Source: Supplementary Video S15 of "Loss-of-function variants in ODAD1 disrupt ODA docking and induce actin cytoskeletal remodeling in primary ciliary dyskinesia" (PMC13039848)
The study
The authors take nasal epithelial cells from patients with primary ciliary dyskinesia carrying variants in ODAD1, a gene encoding a component of the complex that docks outer dynein arms on the ciliary axoneme. They grow the cells as air-liquid interface (ALI) cultures and examine cilia, multiciliated cells and the actin cytoskeleton.

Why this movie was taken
It is the vehicle control for a drug test. The culture is homozygous for the frameshift variant c.705_706insGCAG and received DMSO in the basolateral medium for 48 h from Day 12 of differentiation; its companion movie shows the same genotype given 0.5 µg/mL cytochalasin B, which blocks actin polymerization. Analysis was on Day 24. Single panel, unstained greyscale high-speed video microscopy; the methods give differential interference contrast, a 60× oil objective, 255 frames per second and 37 °C. No fluorescent marker. Scale bar 20 µm. No clock is printed; about 500 of the file's 2000 frames are distinct, so playback timing is uncertain.

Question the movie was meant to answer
What movement, if any, do the cilia of this vehicle-treated culture show, as a baseline for comparison with the drug-treated culture?

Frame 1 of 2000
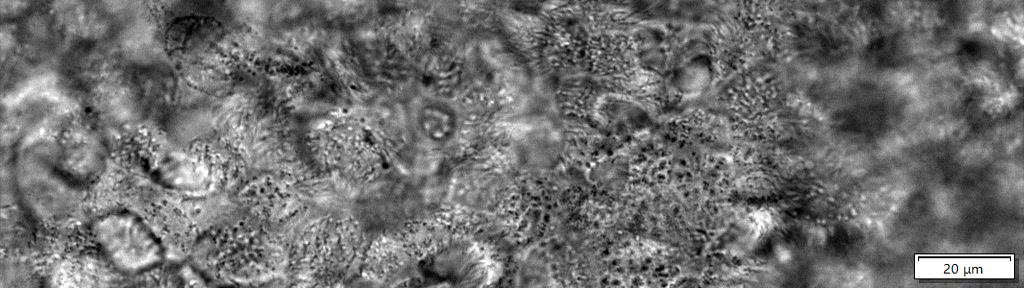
This is a patient-derived nasal epithelium grown at an air-liquid interface, where multiciliated cells each carry a dense carpet of motile cilia among secretory and other non-ciliated cells. In a healthy airway, dynein motors on each axoneme hydrolyse ATP and slide neighbouring microtubule doublets, and the axoneme's structural links turn that sliding into bending that moves mucus. Outer dynein arms supply much of the power and set beat frequency. ODAD1 belongs to the complex that docks them, so this homozygous frameshift should leave few or no outer arms. In other ODAD1-deficient airways, cilia are largely immotile or only twitch, probably through the remaining inner arms. Apical actin, which helps basal bodies dock and space, is the target of the companion cytochalasin B treatment; here DMSO alone was given, ending about ten days before filming.

The cells have clearly built cilia: dense dots across many apical surfaces are probably cilia seen end-on, with some microvilli possible, and fine hair-like fans between them are shafts seen from the side. Assembly has therefore not failed outright. Rounded bodies among them may be bulging or shed cells. The close-up area lies out of focus, so individual cilia cannot be judged there. One frame cannot show whether anything beats; the following frames must test that.

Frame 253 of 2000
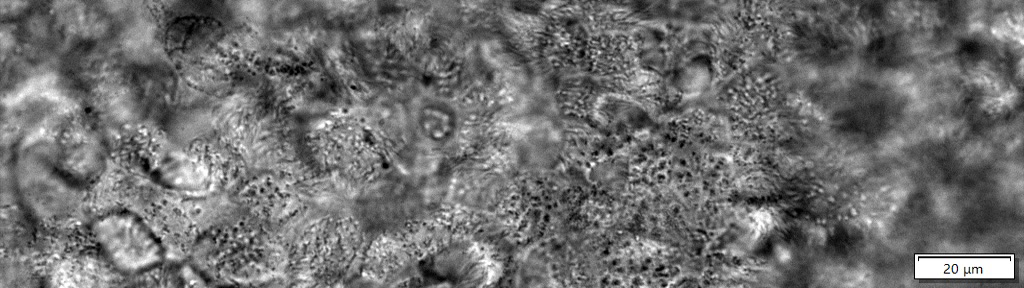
The cilia are essentially still over this interval, which is what an axoneme without outer dynein arms would be expected to do. In a fan of cilia in focus and seen from the side, the shafts keep the same direction and curvature throughout, and neighbouring cells keep their end-on dot patterns. The fluid above is not fully at rest, though: over the out-of-focus edge, a few specks about 1 µm across, probably particles in the apical liquid, creep roughly the same way by about 0.6 to 1.4 µm while the cells beneath stay put.

Healthy cilia in the study's own control movie take seven to eight distinct frames per beat, so they would complete about eight beats here. At 255 frames per second that would be over 30 Hz, against about 10 Hz in healthy nasal samples (PMC7545929), so the real interval is probably longer than a quarter of a second. The speck drift is smooth and one-way, unlike a beat, so it need not be driven by cilia. Stillness alone cannot separate dynein loss from poor cell health or cilia held by mucus.

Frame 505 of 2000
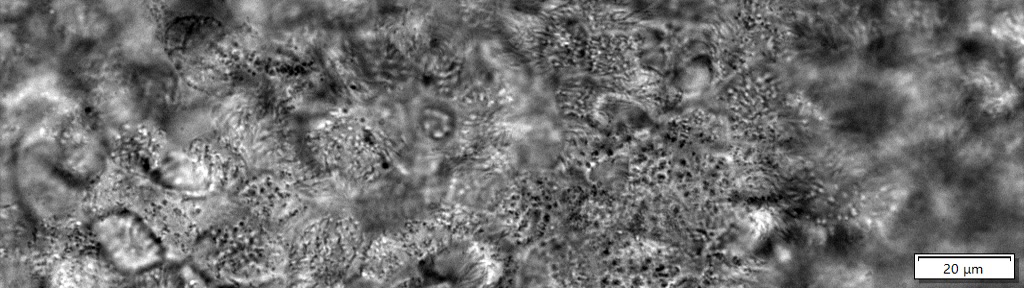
The cilia remain still through frames in which the healthy control would by now have completed about 16 beats. The end-on dots keep their arrangement on cell after cell, the side-on fans hold their posture, and a small granule beside a rounded cell stays in place.

The lack of passive sway adds something: cilia are flexible and coupled through the fluid, so vigorous beating nearby should rock idle shafts, and none rocks. Specks over the out-of-focus edge do keep creeping, about 0.7 to 1.4 µm in this interval, along smooth, nearly parallel paths. A vigorously beating patch close by would probably stir them with each stroke, so a slow bulk drift of the liquid, from evaporation, warming or weak flow from outside the field, fits better. Missing outer arms remain the likeliest cause of the stillness, though motion alone cannot prove it. As a baseline, ciliary movement is close to zero, so any beating in the drug-treated culture would stand out.

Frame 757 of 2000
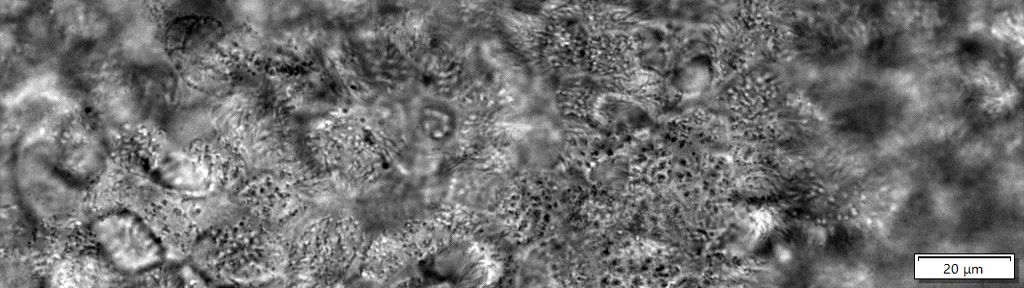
The cilia again show no movement of their own; the healthy control would have completed about 25 beats by now. The end-on dots and side-on fans keep their posture, and the dark granule beside the large rounded cell has not drifted, so material close to the focused cells is not being carried. A brief jolt early on shifts cell bodies and shafts together by about 0.1 µm and back, which is vibration and not ciliary bending. The specks over the out-of-focus edge continue their slow one-way drift, about 0.6 to 1.4 µm, before and after it.

The longer record mainly weakens the case for slow residual motility. Inner dynein arms without outer arms can, in other systems, drive a beat at reduced frequency; a beat of a few hertz would have completed at least one or two cycles by now, yet no shaft visibly swings out and back. Rare twitches, or movements too small to resolve, remain possible. The simplest reading is that the axonemes are not generating effective bending, probably for lack of outer arms, and DMSO-treated cells have no visible beat at baseline.

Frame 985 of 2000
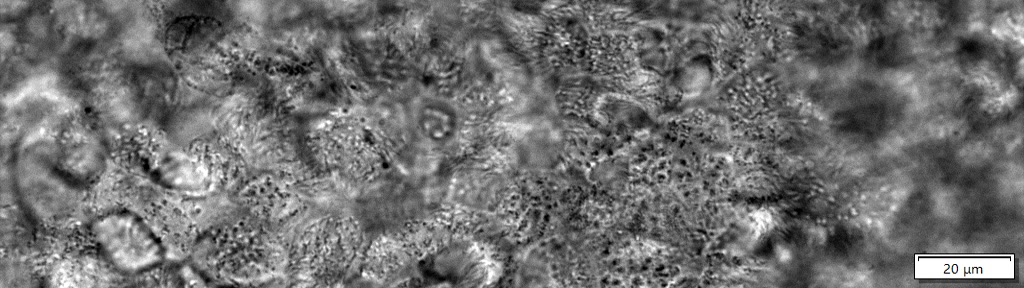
The cilia still show no beat, over frames in which the healthy control would have completed about 32. End-on dots and side-on fans keep their places and posture in the focused part of the epithelium, and the rounded cells and nearby granule stay put.

One movement does stand out in the out-of-focus area: a dark speck just under 1 µm across becomes clear beside a blurred tuft, probably of cilia, because it is drifting into view against it. It advances about 1.4 µm in this interval along an almost straight path, in roughly the same direction as the other specks over that edge. It is probably a particle in the overlying liquid and not part of a cilium, since it never swings back and the tuft keeps its texture. The drift is slow and steady, so passive fluid creep explains it better than a power stroke and recovery.

The vehicle baseline therefore remains no visible beat, consistent with axonemes lacking outer arms. Whether the inner arms generate any force below this resolution cannot be told from these frames.

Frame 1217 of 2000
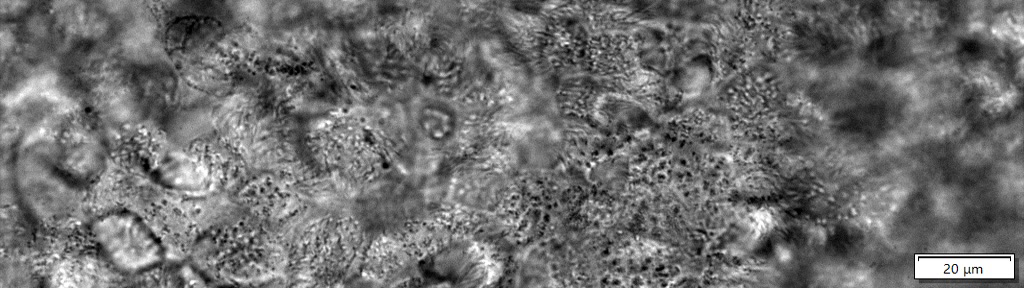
The cilia remain without a visible beat, through frames that would hold about 40 healthy beats. End-on dots and side-on fans keep their places and posture, and the rounded cells do not shift. Over the out-of-focus edge the specks keep drifting together, by about 0.7 to 1.2 µm, without the to-and-fro that cilia stirring there would impose. On one ciliated cell nearer the focused area, a single spot about 1 µm across darkens abruptly and stays dark; with no return, it is more likely a particle that settled than a twitch.

This further lowers the room for slow, inner-arm-driven beating, since even a beat of about one per second should have moved some shafts by now. It also keeps the fault downstream of cilium building: these cells have grown and kept dense cilia, but their axonemes show no effective bending, probably because outer arms cannot dock. Rare twitches, movement below this resolution, or restraint by mucus cannot be excluded. The vehicle baseline is unchanged.

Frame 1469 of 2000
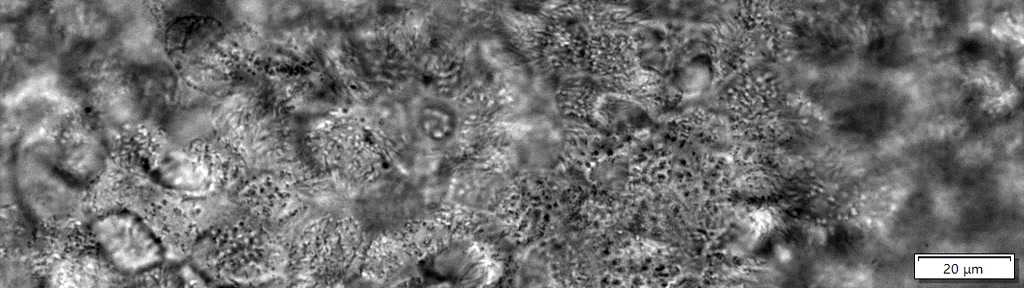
The cilia still show no beat, and the frames so far would hold about 48 healthy beats. This interval is a sharper test than the blurred areas: on cells in focus the end-on dots keep their spacing, and the arched row of shafts beside the bright, probably ciliated, tuft keeps its curve. The only steady movement is above the out-of-focus edge, where the specks creep on by about 0.8 to 1.5 µm.

The dots alone are weak evidence, since a cilium cut optically near its anchored base would move little even while its tip swept widely. The side-on shafts close that gap, because more of their length is visible and they do not swing either. Bending therefore appears to be missing along the shaft, probably because undocked outer arms leave too little dynein force. Restraint by mucus, poor cell health or rare twitches remain possible. The DMSO baseline is unchanged.

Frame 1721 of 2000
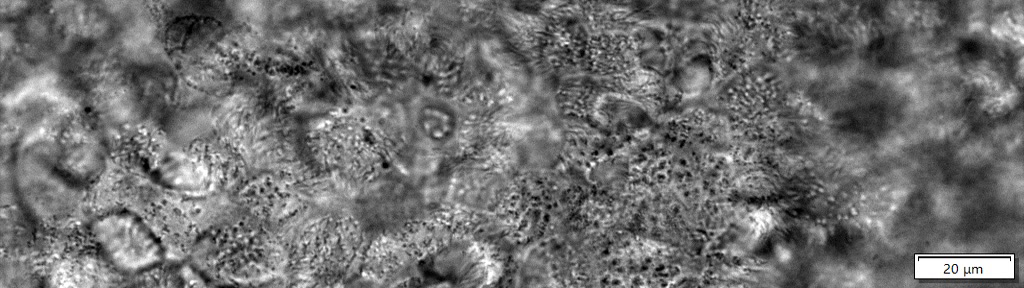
The cilia still show no visible beat, over frames that would hold about 57 healthy beats. End-on dots keep their spacing, side-on fans hold their posture, and the rounded cells and neighbouring granule have not drifted. The blurred, probably ciliated, tuft keeps its texture with no repeated swing.

The specks over the out-of-focus edge again drift the same way, by about 0.7 to 1.3 µm. Their paths stay remarkably straight: particles this small should jitter visibly in watery fluid, so they probably lie in a thicker, mucus-like layer that creeps as a sheet. Such a layer could also hold cilia, which keeps mucus restraint open. A second spot near the blurred boundary darkens within a few frames and stays dark, again without the return expected of a beat.

Nothing here changes the reading that these cells keep their cilia while the axonemes produce no effective bending, probably for lack of docked outer arms. Very brief or very small twitches, and the other causes of stillness already raised, stay open.

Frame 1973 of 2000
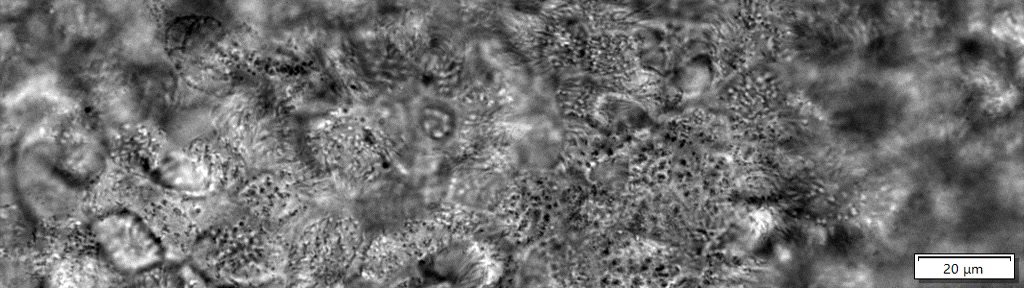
The cilia show no visible beat over the great majority of the record, frames that would hold about 65 beats in the healthy control. Around a smooth domed cell, probably non-ciliated, the neighbouring side-on shafts keep their curve and the end-on dots keep their spacing. The bulging cells also stay put.

The posture is the same in every successive frame, not only in widely spaced views, so a regular beat cannot be hiding in step with the sampling. The specks over the out-of-focus edge continue their slow drift, about 0.8 to 1.2 µm in this interval, with no pulsing that would tie it to a beat.

The vehicle baseline is therefore a ciliated epithelium without visible beating, under liquid that creeps slowly over one edge, probably passively. Undocked outer dynein arms are the probable cause of the stillness, with any inner arms not producing visible bending. This movie does not show arm loss directly, nor exclude rare twitches, mucus restraint or poor cell health. It also cannot say whether apical actin contributes; that needs the cytochalasin B companion.

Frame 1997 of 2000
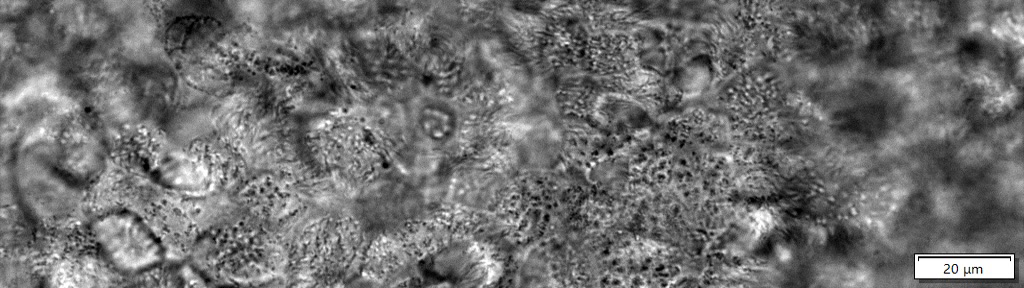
The cilia stay without visible bending through these last, consecutive views, which test fast movement directly. In the healthy control, the same number of successive frames covers most of one beat, and its cilia change shape strongly from one to the next; many unsynchronised cilia should therefore include some in mid-stroke. Instead, side-on fans keep their curve and end-on dots keep their spacing. The dark granule beside the rounded cell also stays put, though it may be stuck to the cell or held in mucus. The drifting specks would advance only about 0.1 µm here, too little to see.

This strengthens the vehicle baseline of no visible beat. The record is nominally two seconds, but probably several seconds if healthy cilia beat at their usual rate of about 10 Hz. The likely cause is that outer arms are not docked. Rare twitches, sub-resolution bending, mucus restraint and poor cell health remain possible.

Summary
In a healthy airway, dynein motors bend the cilia of multiciliated cells, and the combined beat moves mucus. Outer dynein arms supply much of the power, and the complex containing ODAD1 docks them. In this homozygous frameshift culture, the cells have built cilia: dense end-on dots and side-on fans of shafts are present from frame 1. Those cilia showed no visible bending in any distinct frame up to frame 1997, a span in which cilia in the study's healthy control movie complete about 65 beats. At 255 distinct frames per second the record would last 2 seconds, but the control would then beat at over 30 Hz, so it probably lasts roughly 4 to 8 seconds. Fans kept their curve, dots kept their spacing, and rounded cells and a nearby granule stayed in place. A jolt near frames 513 to 533 moved the whole field together. The one sustained movement was a slow, smooth drift of micrometre-sized specks over the out-of-focus edge, about 3 to 10 µm in all for those followed throughout; the dark spot beside a blurred tuft near frame 985 is one of them. The drift never pulsed or reversed, so it is probably passive creep of the overlying liquid. The simplest account is that assembly succeeded while force generation failed, probably because outer arms are not docked and any inner arms cannot drive a visible beat.

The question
The cilia of this DMSO-treated culture show no visible movement. The movie answers the baseline question clearly for the focused part of this field: frames 1, 505, 1217, 1721 and 1997 show the same shaft posture and dot spacing, and no regular beat appears between them, although a shared sway of about 0.05 µm would have been detected. The liquid is not wholly still, because specks drift over one edge. It answers only partly for the whole culture, because one field was filmed, some areas are blurred, and rare twitches could be missed. It does not show why the cilia are still, since arm loss, mucus restraint and poor health look alike. Culture itself may matter: in 21 patients with primary ciliary dyskinesia, static and twitching cilia became fully static after air-liquid interface culture (PMC3934921). The companion cytochalasin B movie also shows dense cilia with no visible beat, so in these two fields the drug did not restore visible beating; any effect on cilium number or actin needs staining.

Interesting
1. Neighbouring fans of shafts appear to lean in different directions. Without flow, cells may fail to align their cilia, as reported in other ciliated tissues; passive leaning is an alternative. Confidence is low to moderate. Basal-foot orientation by electron microscopy, with and without imposed flow, would test it.

2. Some surfaces carry coarse, well-separated dots and others finer, denser ones. This could reflect different ciliary number or maturity, microvilli, or simply different focal depths. Confidence is low. Focal stacks with acetylated tubulin, centrin and actin staining would separate these.

3. The specks over the blurred edge drift nearly parallel with little random jitter, while a granule beside a rounded cell in focus does not move. A thick, mucus-like layer may be creeping passively above static cilia, and the granule may be attached to its cell; weak flow from outside the field is an alternative. Confidence is moderate for the drift, low for its cause. Washing the surface and tracking added beads at several heights would test it, including whether mucus holds the cilia; MUC5AC and cleaved caspase-3 staining would identify the rounded bodies.

